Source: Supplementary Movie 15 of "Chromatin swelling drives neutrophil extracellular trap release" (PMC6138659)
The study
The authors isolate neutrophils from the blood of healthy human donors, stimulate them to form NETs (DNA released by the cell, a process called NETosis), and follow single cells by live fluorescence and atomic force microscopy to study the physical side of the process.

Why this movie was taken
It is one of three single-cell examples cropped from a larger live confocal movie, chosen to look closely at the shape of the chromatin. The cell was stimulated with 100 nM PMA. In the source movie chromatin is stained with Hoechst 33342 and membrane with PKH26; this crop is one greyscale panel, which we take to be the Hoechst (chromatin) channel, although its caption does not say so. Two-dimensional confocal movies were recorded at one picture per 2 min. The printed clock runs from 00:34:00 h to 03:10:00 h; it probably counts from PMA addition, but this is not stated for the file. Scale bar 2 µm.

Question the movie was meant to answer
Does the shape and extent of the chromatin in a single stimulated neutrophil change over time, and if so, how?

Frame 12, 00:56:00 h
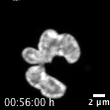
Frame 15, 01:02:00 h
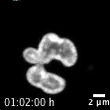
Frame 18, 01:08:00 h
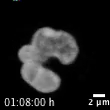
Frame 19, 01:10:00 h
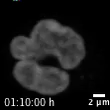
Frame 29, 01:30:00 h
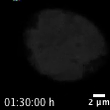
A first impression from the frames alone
A faint extranuclear Hoechst-channel spot precedes swelling and lies where the notch and brightest residual DNA patch later form. Seen: a dim body of about 1 µm, clearly separate from all lobes, becomes discernible around 0:46, is clearest from about 1:00 to 1:04, and shifts slowly away from the nucleus. By eye, its place in the crop nearly matches the notch that excludes swollen chromatin (1:14-1:30) and then the strongest marginal DNA patch (from about 1:40). The notes do not mention it, and note 0 found no DNA signal outside the lobes. Inference: one cytoplasmic structure (granule or membrane cluster, phagosome, mitochondrial DNA, or a small leaked chromatin body) may first exclude the chromatin and then bind it. Alternatives are debris or a platelet next to the cell, PKH26 bleed-through, autofluorescence, or chance overlap, since cell retraction between these times weakens a match by position alone.

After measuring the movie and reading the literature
Faint speck beside nucleus; later link unproven
In one dying white blood cell a faint blue-channel speck sits in the cytoplasm for about 20 minutes, but it fades just before the nucleus swells and could not be followed into the later notch or bright DNA patch, which lie in a thick membrane-rich cap.

What could not be tested comes first: there is no dye-free control, z-stack or DNA-specific label, so the spot's nature is unknown; and the flow test of a link between spot and notch was inconclusive, because it also failed to predict the spot's own path.

The first reader saw something real, in one cell. A round speck about 1 µm across sits in the cytoplasm of this PMA-stimulated neutrophil from about 0:46 to 1:04, peaking near 12 grey levels over a zero background while the nucleus is near 140. Registering the crop to Supplementary Movie 1 places it inside the PKH26 outline. It is not membrane-dye bleed-through: PKH26 is not raised at the spot, and the brightest PKH26 pixels outside the nucleus give at most 1.7 levels in this channel.

The proposed history is not shown. The speck is gone at 1:06, just before swelling. A dim fleck at 1:08 is 2.4 µm away and several flecks appear at 1:10. The close match between speck and later patch holds in picture coordinates, while the cell loses over half its area and its centre moves about 22 pixels; in cell coordinates the two sites differ by 35° and in relative radius, 0.53 against 0.82. A body that leaves and re-enters focus remains possible.

The notch has a plainer description. It is a PKH26-rich cap, where Hoechst and PKH26 are strongly anticorrelated and much wider than the speck. From about 1:20 a fleck within it leads into the later patch. That patch brightens around and after rupture while PKH26 stays constant, and other dots line the opposite rim.

Specks before swelling also occur in 2 of 2 sister cells, but the one in Movie 13 lies on a PKH26 cluster. In 0 of 2 does the speck sit at the picture position of a bright late patch. In cell coordinates, however, one of the two strongest patches is within 33-37° of the speck in both, so a loose same-side relation is not refuted; with several dots per rim it is weak evidence.

The source paper's Supplementary Fig. 8c already describes chromatin dots near the surface, and Fig. 2d shows notch and dots in apparently this cell. I found no mention of the early speck in the passages read. Nuclear-envelope budding in NET formation is cited elsewhere.

Conclusion: speck real, identity unknown; notch and patch ordinary; shared origin unproven (different things about 65%, one body about 20%). Interest is low.

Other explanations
1. One persistent body (the reader's reading): for, match within about 1 px in the picture, notch fleck leading to patch; against, track lost at frame 17, 2.4 µm jump, several flecks at frame 19, 35° mismatch, 0 of 2 picture matches in sisters. Not excluded; about 20%.
2. PKH26 bleed-through for the spot: against here, red at spot 71.4 vs ring 67.5 (SD 7.8), and the 20 brightest extranuclear PKH26 pixels (mean 102-242) give only 1.0-1.7 Hoechst levels against a spot peak of 8-13. But a weak red-Hoechst correlation exists outside the nucleus (0.15-0.49), and in Movie 13 the speck has red 162 vs ring 110, so there it is open. About 5% for this cell.
3. Debris or platelet: against, the spot is well inside the cell outline; a body above or below is possible in one plane. About 10%.
4. Autofluorescent granule or other non-DNA body: cannot be tested, no no-Hoechst control; compatible with all data and with the best explanation.
5. Compression artefact: blocks of 1-2 levels exist, but the spot is round and lasts 10 frames. Below 3%.
6. Late patch is bleed-through: against, PKH26 constant while the patch rises 4-5 fold.

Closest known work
Nearest: PMC6138659 (source, opened): chromatin dots near the surface during swelling, perhaps chromatin-filled vesicles. Same: rim dots. Differs: no speck before swelling and no predecessor link. What is left as new is only the early speck, in 1 cell, with weaker specks in 2 sisters. PMC11384698 (opened): cites nuclear-envelope budding in NET formation by electron microscopy; no live tracking of such a body. PMC10418979 (opened, passages): vesicles after PMA, no cytoplasmic DNA body found. PMC9813678 (opened, passages): expansion microscopy, none found. PMC5423591 (opened, passages): none found. PMC7502743 (opened, passages): microvesicle shedding. Not opened: PMC3206950 (interphase micronuclei by nuclear budding in other cells), PMC10599146 (mitochondrial DNA release).

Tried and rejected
Optical flow of PKH26 to link spot and notch: run, inconclusive because its control on the spot failed by 4-9 px, although its control on the slow late patch was within 2 px. Cell-coordinate comparison in sisters: run; weakened my first statement that their patches lie elsewhere (33-37° for one of the two strongest patches, 76-171° for others). Auto-gain for the fall at frame 30: rejected, other cells keep their blue level while this cell halves. Spot in Movie 1 blue: not resolvable, 3.4 vs 3.5 (SD 3.1). Substrate-fixed body: the spot drifts 8 px in 18 min. Specks counted after swelling starts: dropped, halo peaks swamp them. Could not be run: no-Hoechst control, z-stack, anti-DNA, mitochondrial or granule labels.

